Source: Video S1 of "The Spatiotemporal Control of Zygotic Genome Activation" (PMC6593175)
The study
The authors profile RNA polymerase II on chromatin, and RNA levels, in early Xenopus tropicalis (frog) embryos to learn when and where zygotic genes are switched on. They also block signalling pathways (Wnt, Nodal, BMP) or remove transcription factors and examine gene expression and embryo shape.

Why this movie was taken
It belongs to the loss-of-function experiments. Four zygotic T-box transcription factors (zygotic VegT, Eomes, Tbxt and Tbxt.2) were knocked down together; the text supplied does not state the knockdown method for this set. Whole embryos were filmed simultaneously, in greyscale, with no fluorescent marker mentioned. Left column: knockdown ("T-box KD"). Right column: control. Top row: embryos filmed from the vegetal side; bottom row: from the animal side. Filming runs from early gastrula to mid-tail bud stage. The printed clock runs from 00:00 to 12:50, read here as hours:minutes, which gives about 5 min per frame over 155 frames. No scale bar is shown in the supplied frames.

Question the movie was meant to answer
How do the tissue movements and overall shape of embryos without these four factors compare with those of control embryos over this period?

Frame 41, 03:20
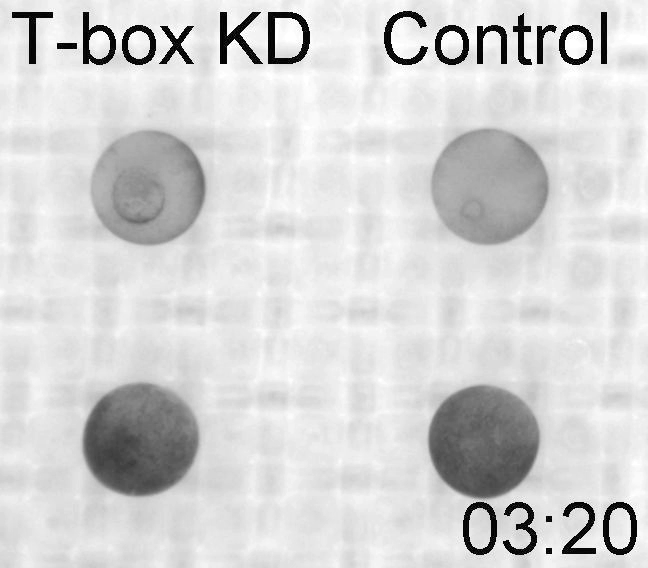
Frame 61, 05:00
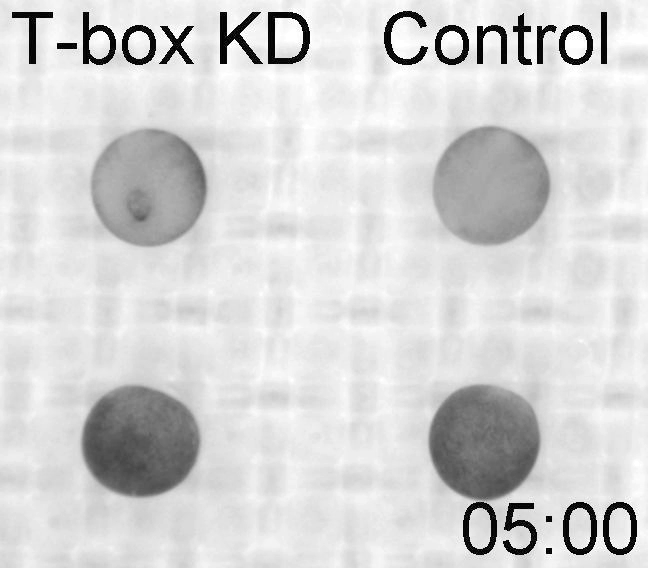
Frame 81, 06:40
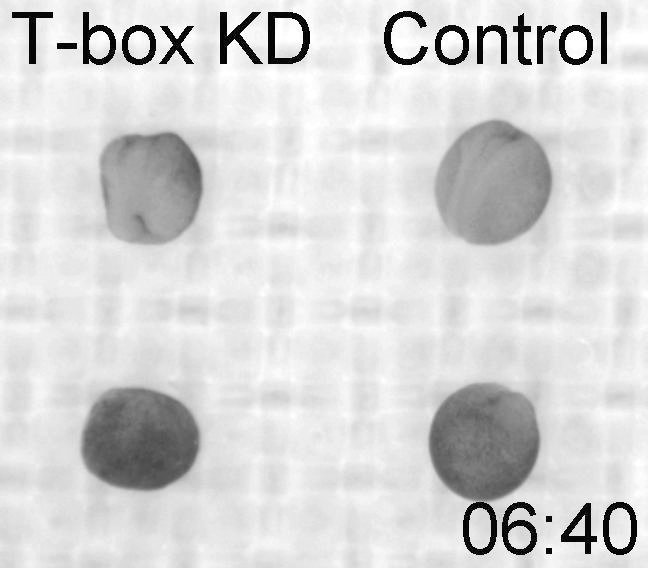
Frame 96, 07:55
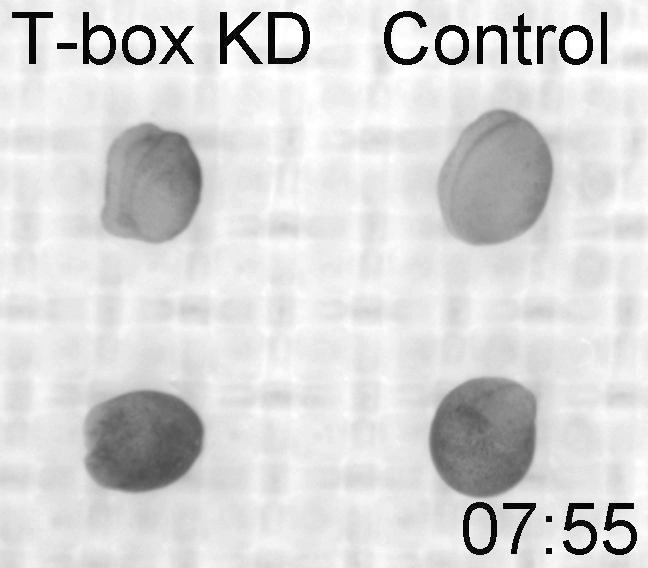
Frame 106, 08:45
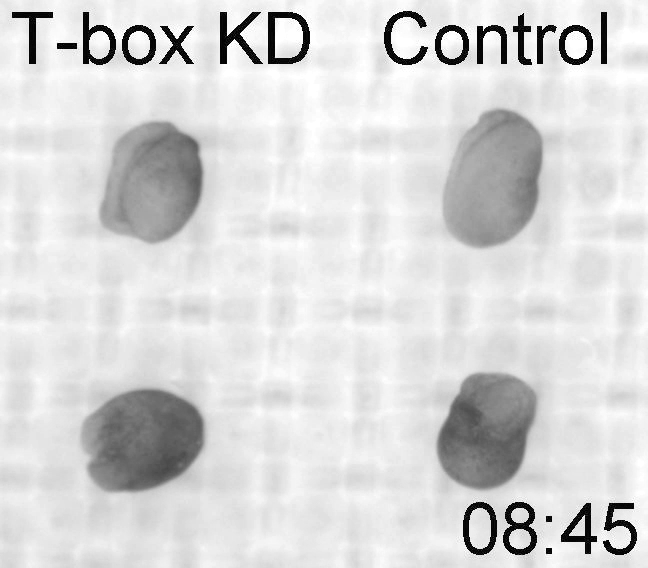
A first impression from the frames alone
The last of the yolk plug disappears into a dark slit as the knockdown body deflates. Seen: at 05:05 the knockdown still shows an oval plug in a round body. By 05:30 the plug is a small dark slit and the body is already angular, and by 05:50 a notch is plain. The late step in closure therefore coincides with volume loss. Inference: cause could run either way. Falling internal pressure could let the plug retract and the lips meet, or sudden plug retraction could open a path for fluid. This suggests internal pressure may be one brake on late closure when mesodermal pull is weak.

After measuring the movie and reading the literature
Yolk plug closes steadily while one embryo shrinks
In the one frog embryo lacking four T-box genes whose yolk plug can be seen, the plug disappears while the body shrinks in outline, but it had been closing at nearly the same speed for an hour before, so this movie gives no support for internal pressure having held it open.

The decisive tests, puncture, reinflation, fluid labelling and faster filming of many embryos, cannot be run on this movie. Only one knockdown shows its plug. What follows is limited to that embryo, its sister and two controls.

Frog gastrulation ends when a ring of tissue closes over the yolk plug. The first reader saw the last of the plug vanish as a knockdown body lost its roundness, and suggested that internal pressure brakes late closure.

The coincidence is real in 1 of 1 knockdown with a visible plug. Its outline grows until frame 64, then falls 7% by frame 71 and 11% by frame 80, while the plug narrows to a dark slit. The other knockdown shrinks from frame 59 (8% by frame 80), with its plug out of view; neither control shrinks then.

The brake is not supported. The plug edge was traced in frames 36-78. Its diameter falls 1.33 px per frame at frames 52-58, 1.26 at 58-64 and 1.41 at 64-70; a line fitted before shrinkage predicts 14.9 px at frame 71, and 14.2 was measured. The change at frame 64 is +6% (95% interval -3 to +16%); short axis +4%, long axis +11% with an interval reaching +26%. All three lean towards faster and none is distinguishable from no change, so a modest effect remains possible. In 1 of 1 control with a visible plug, closure finishes while the outline grows.

What causes the shrinkage is untested. Two of two controls lose 14-17% of outline abruptly at frames 101-107, and two of two knockdowns do not. The control event resembles the known collapse of the archenteron, when fluid leaves through the blastopore after stage 20. Early fluid escape in the knockdowns is one reading. Against it, the first step in one knockdown is a local dent that persists at the upper right, and neural folding and tilting follow, so reshaping is nearly as likely. A compression artefact was checked and does not explain the dent.

The paper cites the movie for impaired gastrulation movements. All four main figures and the supplement pages viewed give no shape data for this knockdown. The nearest paper, PMC10182286, treats the blastopore as a gate for archenteron fluid in later embryos. What is left as new is small: two T-box knockdowns shrink about three hours before the controls, one with its plug still open.

Verdict: coincidence confirmed with n=1; pressure-brake interpretation not supported, with modest effects not excluded.

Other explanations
(1) Falling pressure releases the plug (the finder's main suggestion). For: same half hour, n=1; speed estimates lean faster by 4-11%. Against: intervals all include zero; most narrowing came before frame 64; 1 of 1 visible control plug closes while its body grows. Gains up to about 16% in diameter speed, 26% in long-axis speed, are not excluded. About 15%. 
(2) Plug retraction opens a leak. For: the blastopore is still open when area starts to fall. Against: no step in plug size at onset; the dark end deepens gradually from frame 55 to 64, then levels. Order cannot be resolved at 5 min. About 10%. 
(3) Shrinkage is reshaping (buckling, neural folding, tilt) rather than fluid loss. For: local dent in 1 of 2 knockdowns; neural folds and elongation follow; volume estimates depend on the unknown third axis. Against: rapid onset in 2 of 2. About 45% for the outline loss. This concerns the cause of shrinkage and can be true alongside steady closure. 
(4) Segmentation or video-compression artefact. Background image change peaks about every ten frames, and the dent falls at frame 60, so it was checked: the edge moves 4-5 px and stays there, local image change is 3.1 against about 1.3 before, and area shows no ten-frame pattern in either knockdown. Under 3%.

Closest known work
Nearest: PMC10182286 (opened by passages). X. laevis neurulae expel archenteron fluid through the blastopore after stage 20; pressing blastopore lips resist about 10 Pa; a contraction inhibitor at the ventral end causes early excretion. Same: abrupt body shrinkage like that of 2 of 2 controls here. Differs: closed slit in neurulae, no T-box loss, no plug-closure speed. Left as new: only that 2 of 2 T-box knockdowns shrink about three hours before the controls, 1 of 1 with its plug still open; cause unknown. 
PMC5896886 (passages): convergence tension in marginal-zone explants, resisted by tissues such as vegetal endoderm. PMC9064293 (passages): convergent thickening closes the blastopore; closure rate depends on deep marginal tissue. PMC3791401 (passages): loss of all these T-box factors impairs gastrulation and abolishes mesoderm; no shrinkage in the passages read. PMC6753111 (passages): mPouV/Sox3 double loss fails to close the blastopore.

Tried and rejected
Dark-threshold plug segmentation leaked into shaded body. Threshold 205 outlines caught background corners, replaced by 180-190; the clipped box of one control was enlarged. Three attempts to track the control plug failed, so no control closure speed is given. Spheroid volumes not used. In the vegetal control, outlines of the first 20 or so frames give uneven area by frame phase at threshold 185 and were not used. My first draft said effects under 10-15% would be missed; the corrected interval reaches 16% for diameter and 26% for the long axis. It also put the gap to the control event at 'over two hours'; it is about three (frames 59 and 64 against 101). Literature searches returned no report of closure speed changing with deflation.

